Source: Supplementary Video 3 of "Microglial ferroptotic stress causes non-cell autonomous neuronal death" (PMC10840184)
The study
The authors use primary mouse cultures of microglia, astrocytes and neurones, human spinal cord tissue and a mouse model of amyotrophic lateral sclerosis to ask what part ferroptosis, an iron-dependent cell death involving lipid peroxidation, plays in neurodegeneration.

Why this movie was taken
It is part of testing how glial cells respond to different ferroptosis inducers. Mixed glial cultures (microglia and astrocytes) from C57BL/6 mouse brain were imaged live. Columns: control; BSO (1 mM, blocks glutathione synthesis); BSO plus liproxstatin-1 (Lip1, a lipid radical scavenger). The methods give 4 days of BSO for such experiments, with Lip1 added at the start and again after 2 days; how the printed clock relates to this is not stated. Rows: microglia (magenta, labelled isolectin); lipid peroxidation (yellow, C11-BODIPY, from oxidised relative to reduced dye); nuclei of all cells (blue, Hoechst); merge. The clock runs 00:40 to 06:00, apparently hours:minutes, about 20 min per frame. Scale bar length not given for this movie.

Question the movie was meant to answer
Does lipid peroxidation appear in these cultures, in which cells, and do the cells and signal differ between the three conditions over time?

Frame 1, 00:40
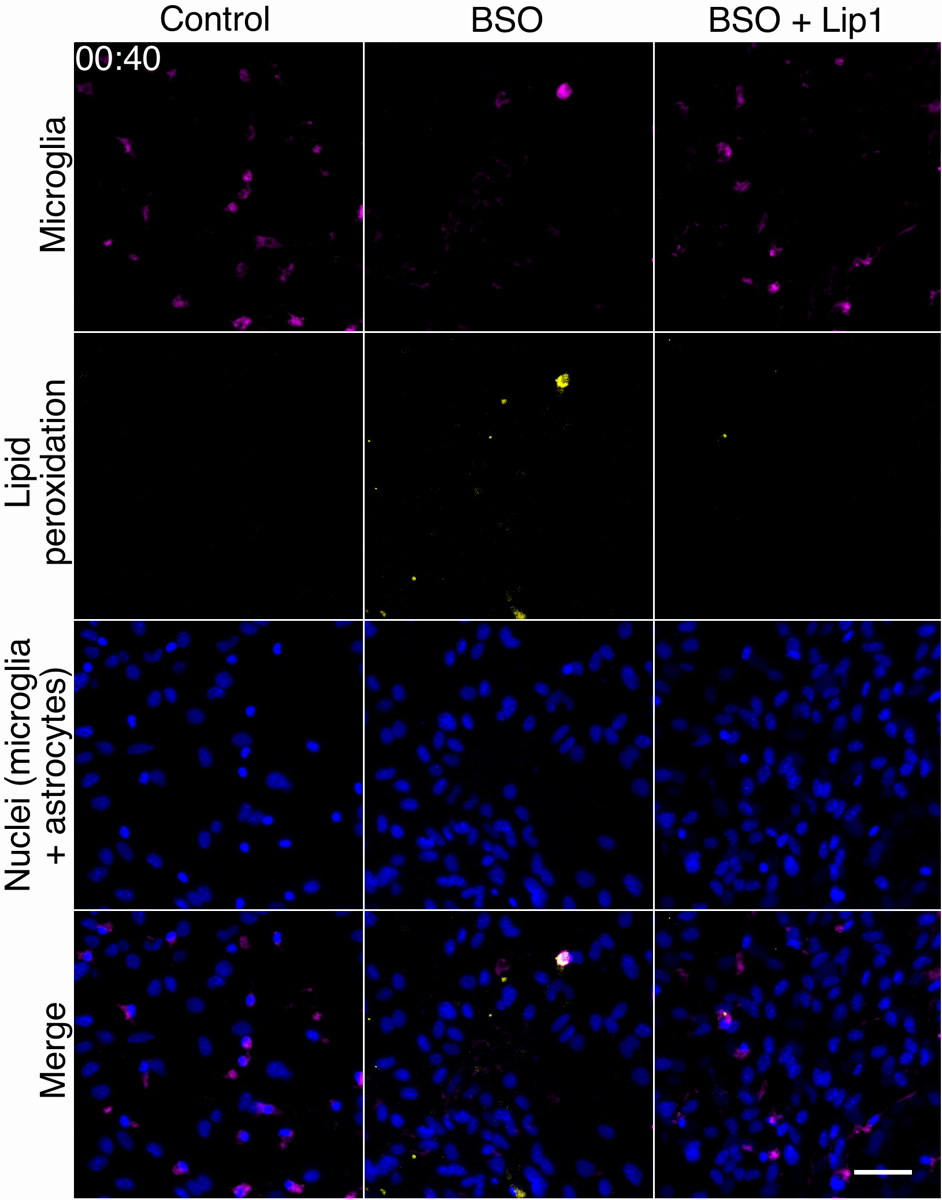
Mixed glia hold lipid peroxidation in check with glutathione. GPX4 spends it to reduce phospholipid hydroperoxides to harmless alcohols before iron can turn them into chain-propagating radicals. BSO blocks glutamate-cysteine ligase, so glutathione runs down and GPX4 loses its substrate. Liproxstatin-1 leaves that depletion in place but traps the radicals, so it tests whether peroxidation itself does the damage. Astrocytes carry no marker here and are inferred as nuclei without isolectin.

Control microglia are scattered among the astrocytes, with no detectable C11-BODIPY oxidation. In BSO the system is already disturbed: very few clear microglia remain, and the brightest is a compact, rounded cell whose isolectin signal coincides with strong lipid oxidation. A second sizeable oxidised patch at the field's lower edge, with roughly a third of that cell's signal, carries no isolectin, so it may be the remains of a dead cell or a cell the lectin has not labelled. Smaller oxidised spots and faint isolectin-positive scraps lie elsewhere, probably debris from microglia that died earlier, although that loss precedes the movie. Most other nuclei, presumably astrocytic, look smooth and oval without strong oxidation, suggesting that microglia are the more vulnerable cells, as in primary cultures compared cell type by cell type (PMC9469838). With Lip1, microglia are again numerous and oxidation is limited to a few tiny spots, one within a microglial cell, as expected if radical trapping protects them. Nuclear density differs about twofold between fields, so one frame cannot establish how many cells were lost.

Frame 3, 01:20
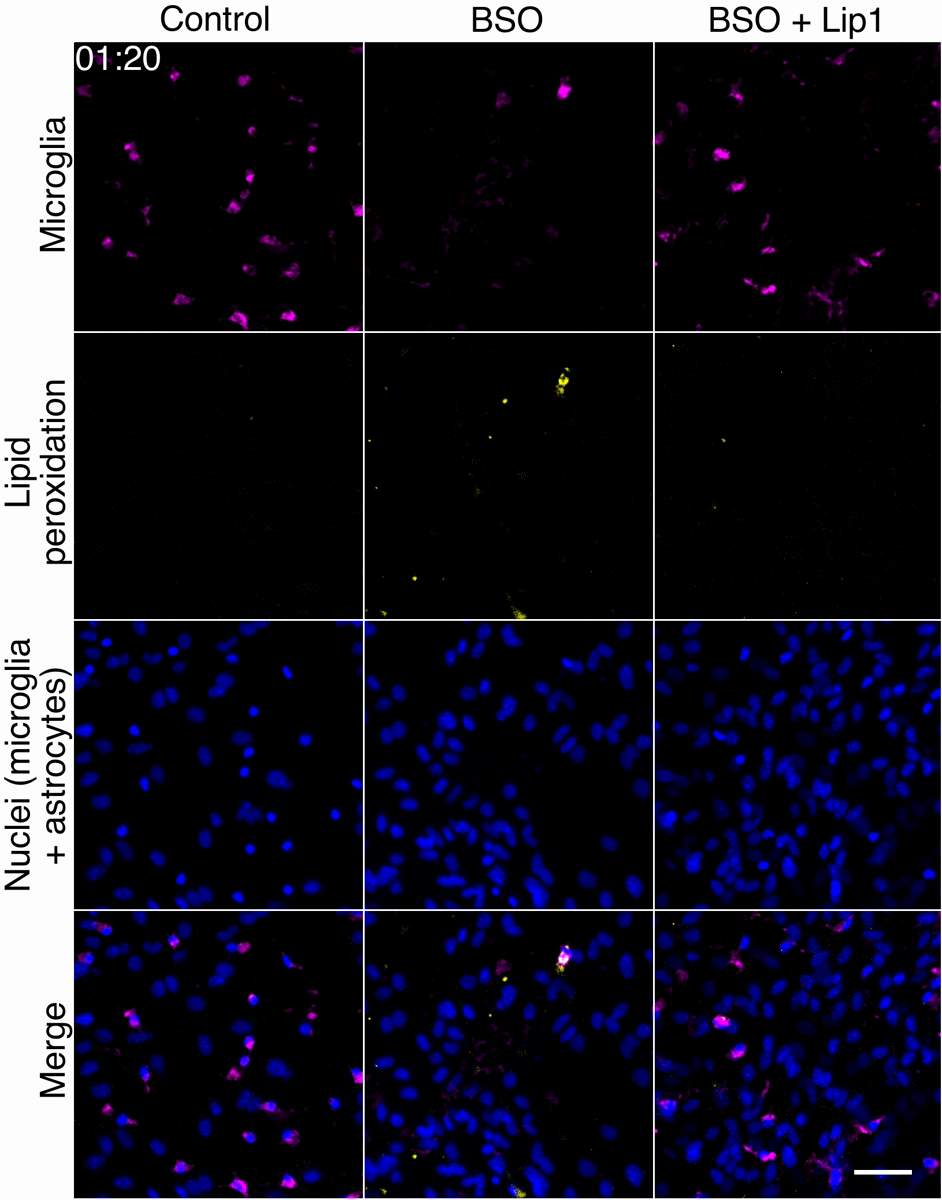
The surviving glia now separate by behaviour. Control microglia crawl and reshape between largely stationary neighbouring nuclei, presumably astrocytic, and still show almost no C11-BODIPY oxidation. Lip1-treated microglia do the same: several shift or change outline, and one near the lower edge goes from compact to broadly spread. Radical trapping therefore seems to preserve cytoskeletal activity as well as cell presence. A tiny oxidised spot persists in one of these microglia without spreading, as expected if chain propagation is blocked. Isolectin brightens in both conditions, probably through continued binding and uptake of the label.

In BSO, the oxidised microglial cell stops being round: it puts out a faint isolectin-positive process on one side, and its once-compact oxidation breaks into separate puncta. One punctum enters the new process, while others lie behind the cell, beyond its isolectin outline. The trailing ones could be oxidised membrane left on the substrate or a thin tail too faint to see with lectin; within the body, oxidised lipid may be gathering in lysosomes or droplets, and engulfed debris is another possibility. It still retains isolectin, so its death is not established. The other oxidised spots and faint scraps barely move, supporting the debris reading, and surrounding nuclei remain intact.

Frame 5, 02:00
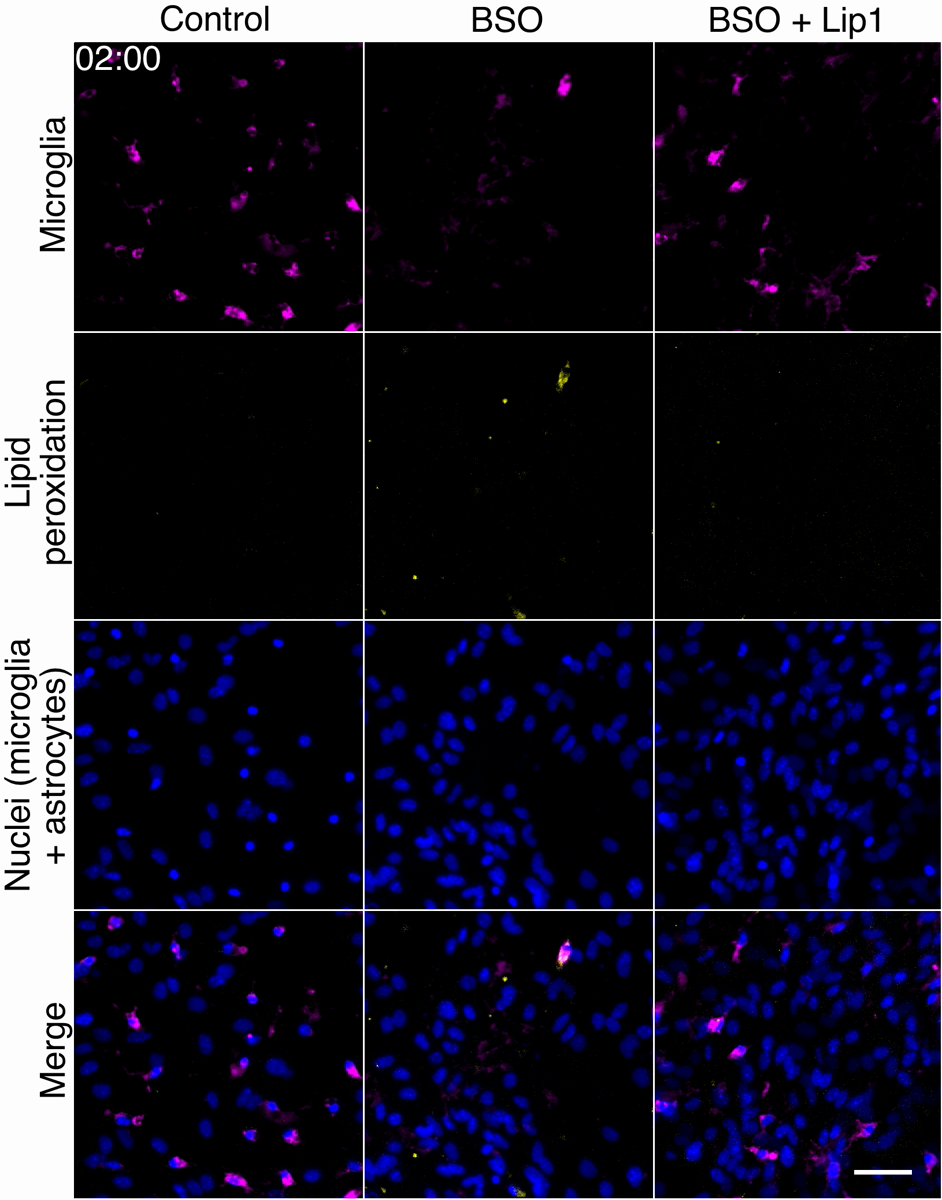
The oxidised microglial cell in BSO is holding together, not bursting. It becomes longer and narrower, keeps strong isolectin signal around a visible nucleus, and its C11-BODIPY signal dims by over a quarter, from bright puncta to a weaker, patchy pattern along the cell. An intact, elongating cell argues against general membrane fragmentation. The fading need not mean lipid repair: the motionless oxidised patch at the lower edge of the field dims by a similar share over the same 40 minutes, although it shows no sign of being an active cell and some other spots hold steady. A shared cause such as bleaching, or fresh unoxidised dye still entering membranes and lowering the ratio, would explain both, and clearance or a shift in focus could add to it. The scraps and isolated spots nearby stay put, and no surrounding nucleus shows clear collapse.

Control microglia still crawl without obvious oxidation: one stretches along its path, trails a thin process, then shortens as its nucleus advances, a typical protrusion-and-retraction cycle. Lip1-treated microglia also remodel, extending branched processes near the lower edge. One carries its tiny oxidised spot along as it shifts, supporting an internal location, probably a lysosome or lipid droplet, with no sign of spread.

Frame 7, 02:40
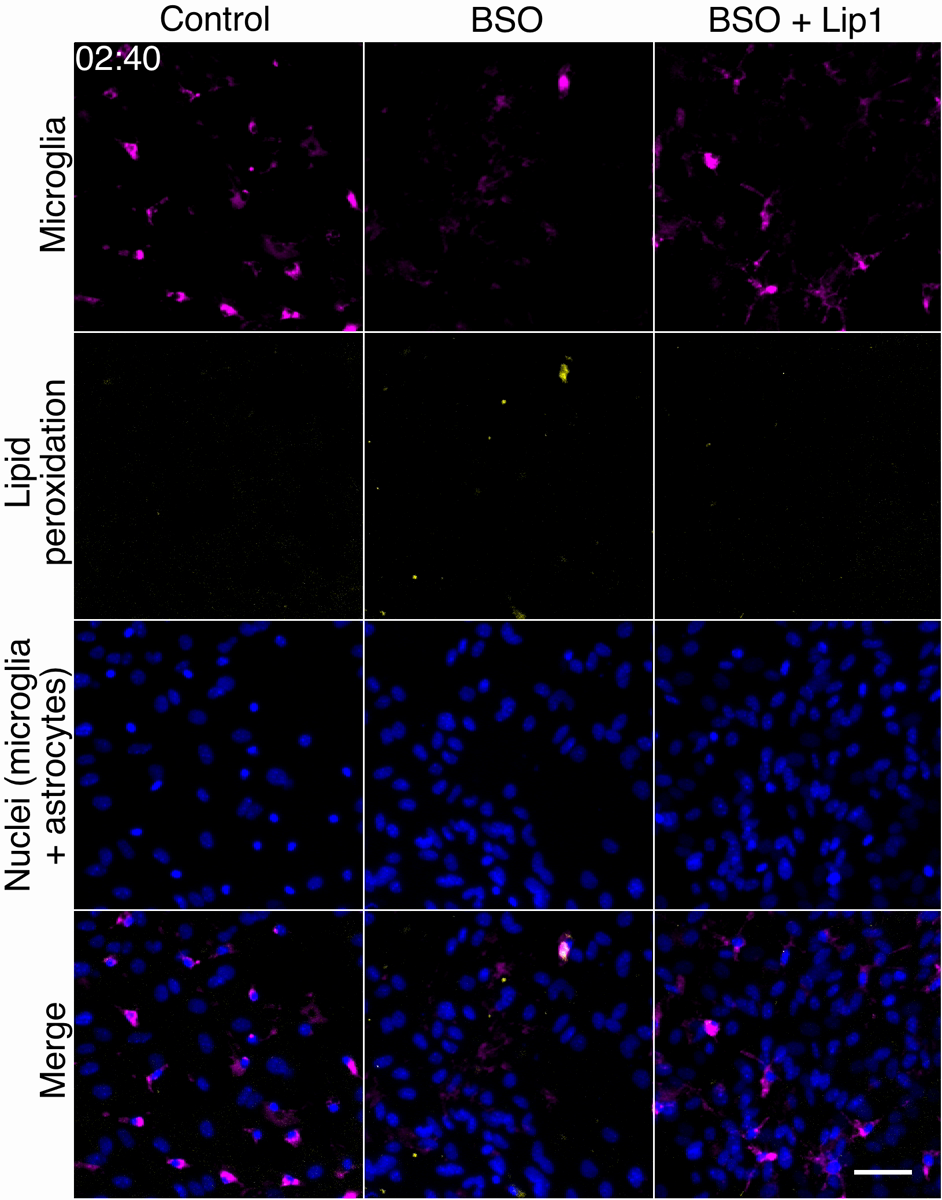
The BSO microglial cell is setting off, nucleus first, rather than rounding up. Its bright body stays an elongated oval, but a faint isolectin-positive process now reaches past the nucleus at the front and a short tail shows behind, so the whole cell lengthens to more than two nuclear diameters. Its nucleus has moved nearly one diameter since 00:40. C11-BODIPY oxidation gathers from a patchy trail into a denser patch behind the nucleus, leaving a faint fleck in the leading process. Total oxidation barely changes, so the brighter patch is more likely collected oxidised membranes or lysosomes than new peroxidation. Retained isolectin and the absence of swelling or bursting fit a living, polarising cell. The surrounding nuclei remain intact.

Lip1-treated microglia become more dynamic and branched. An upper cell extends fine processes, and a compact bright cell leaves its site within the last 20 minutes. A larger cell now lies just below, with a process pointing back there, so it probably migrated, although merging outlines make its identity uncertain. Another keeps its tiny oxidised spot as it shifts, still without spread. Controls keep remodelling with negligible oxidation, so active motility alone does not raise this signal.

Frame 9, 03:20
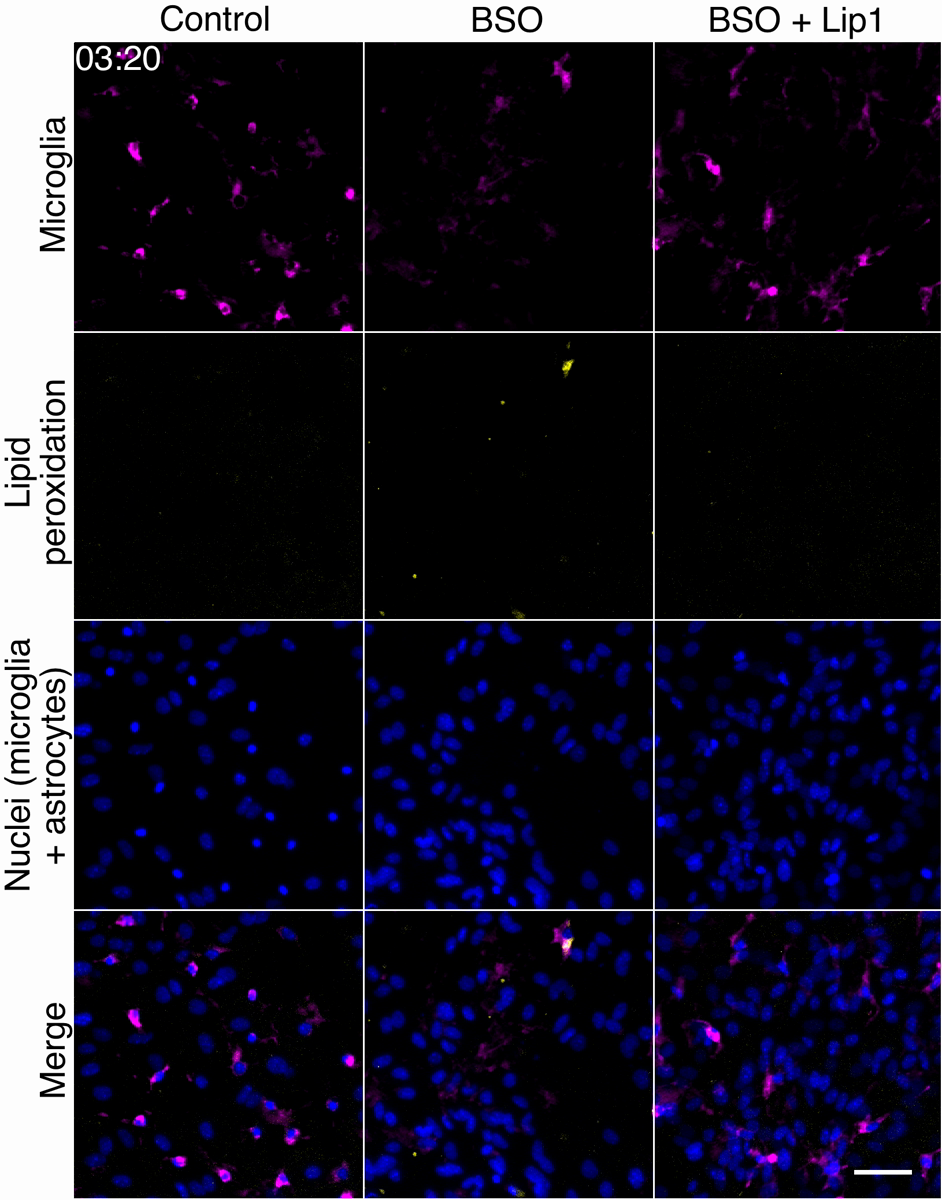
The oxidised BSO microglial cell is alive and migrating. Over 40 minutes its nucleus advances by about two-thirds of a diameter, and the faint front of the cell fills out: by 03:00 an isolectin-positive lobe is spreading beside the nucleus, and by 03:20 the cell has that lobe, a leading process beyond the nucleus and a short tail behind. The lobe carries little C11-BODIPY oxidation; most signal stays in a dense patch beside and behind the nucleus, with a fleck in the leading process. Such polarity suggests that oxidised lipid is held in an internal store, probably lysosomes or droplets, rather than spread evenly along the surface. Total oxidation hardly changes meanwhile, so this cell tolerates a substantial oxidised load for now. Neighbouring nuclei remain intact.

Lip1-treated microglia keep extending processes: the compact bright cell that holds the tiny oxidised spot sends out a curved arm, and others elongate between neighbouring nuclei. The spot moves with the cell and dims, possibly through dilution, clearance or a focus shift. Controls keep crawling with negligible oxidation.

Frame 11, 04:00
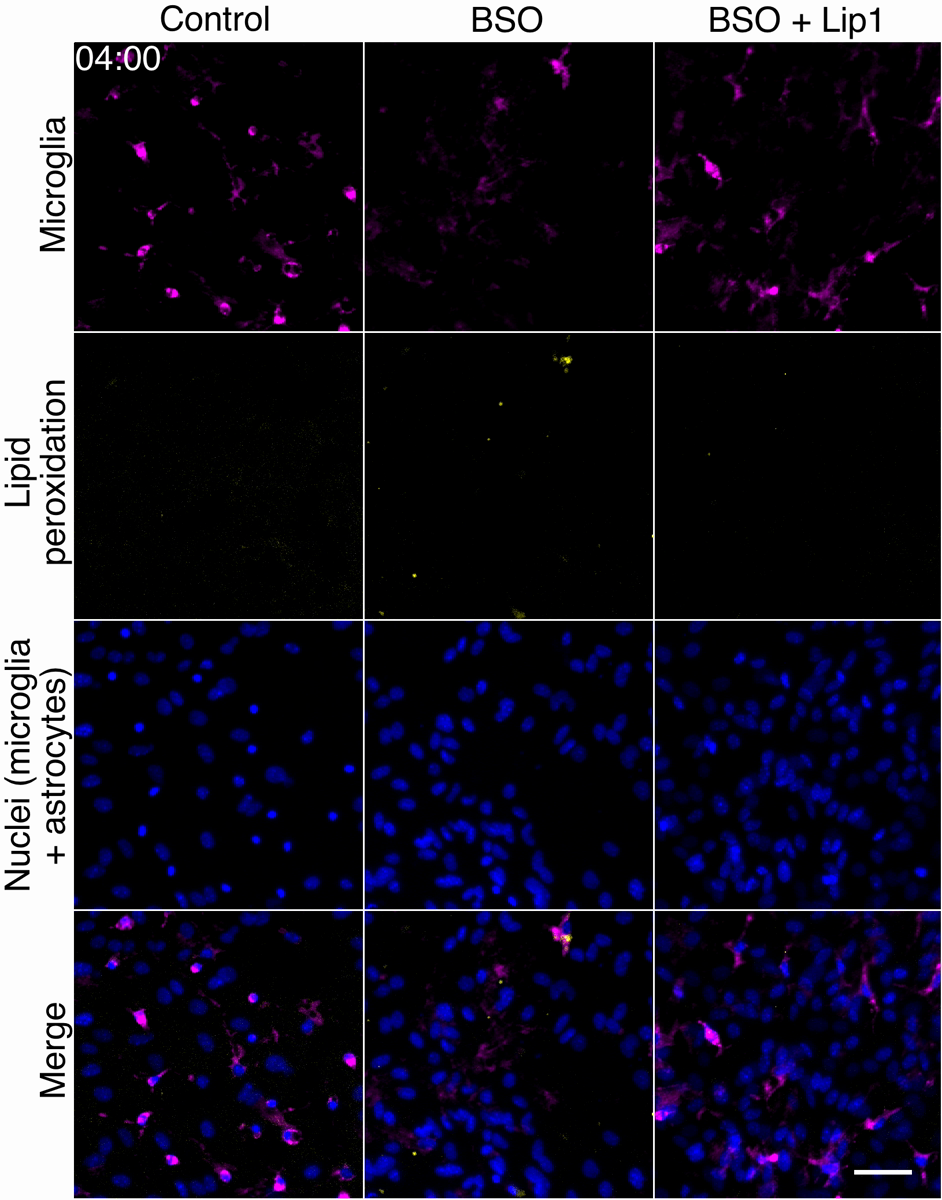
The oxidised BSO microglial cell redistributes its oxidised lipid while continuing to move. Its nucleus advances another half-diameter and its leading process lengthens toward the edge of the field, while it keeps its side lobe and short lower tail. The dense C11-BODIPY patch shrinks to a compact core beside the nucleus, with small puncta now reaching the lobe and tail. The lobe therefore no longer stays nearly free of oxidation, as it did at 03:20: it now holds about an eighth of the signal. Discrete puncta favour vesicles or droplets carried through the cytoplasm over a wave of peroxidation in the surface membrane. Total signal falls by about a quarter, through clearance, dye turnover or focus, which does not establish recovery. Nearby nuclei show no clear collapse, and the scraps remain in place.

Lip1-treated microglia keep cycling between protrusion and retraction: the spot-bearing cell withdraws its curved arm and lengthens, a central cell opens from compact to irregular, and one at lower right stretches out a long process. Oxidation stays limited to isolated specks. Controls also reshape, and a trace of oxidation, barely above background, begins to favour their microglial outlines. One rounded control microglial cell holds its nucleus in one isolectin ring and a second, nucleus-free space beside it, probably a vacuole or an engulfment cup.

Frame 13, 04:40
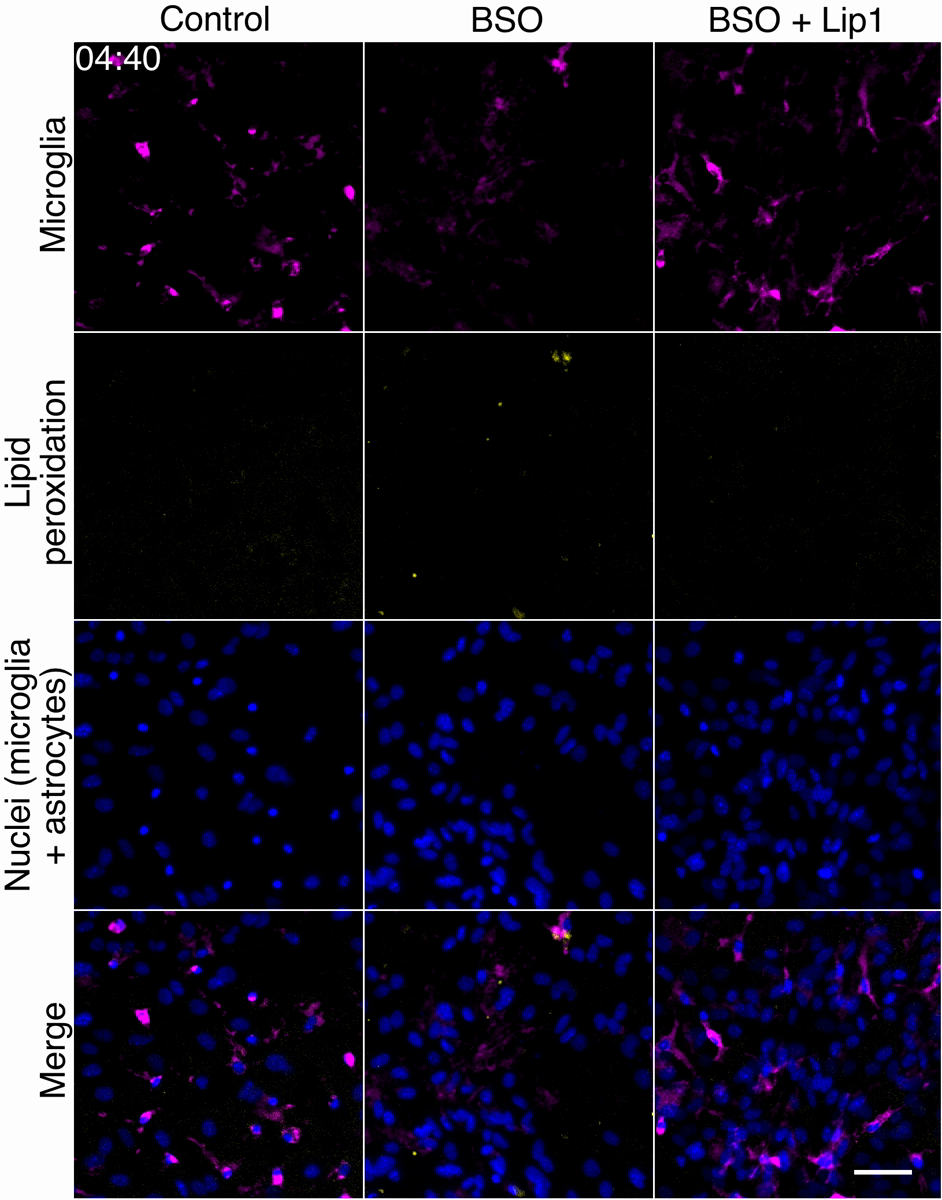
The oxidised microglial cell in BSO partitions its lipid load: the compact C11-BODIPY core divides into two clusters of puncta, one beneath the nucleus and one in the side lobe. The lobe's share rises from about an eighth to a third while the core loses signal and the total stays level, which fits oxidised vesicles or droplets being redistributed inside a living cell better than new oxidation in the lobe. As the cell body advances, the tail thins to a beaded strand whose tip stays nearly where it was, like a retraction fibre still stuck to the substrate. Forty more minutes without rupture strengthens the case that this cell tolerates its load for now. The debris-like spots stay fixed, and neighbouring nuclei remain intact.

Lip1-treated microglia become more elaborate: those along the left edge extend long branched processes, the spot-bearing cell draws out a thin tail, and one at lower right lengthens into a broad diagonal band. The tiny oxidised spot is at its faintest, still inside its cell, through dilution or focus. Controls keep reshaping, and their faint oxidation now clearly favours microglia: averaged over isolectin outlines it is about five times the background, yet still tiny beside the BSO cell. In the Lip1 field, brighter isolectin brings no such signal, so lectin spill-over is unlikely.

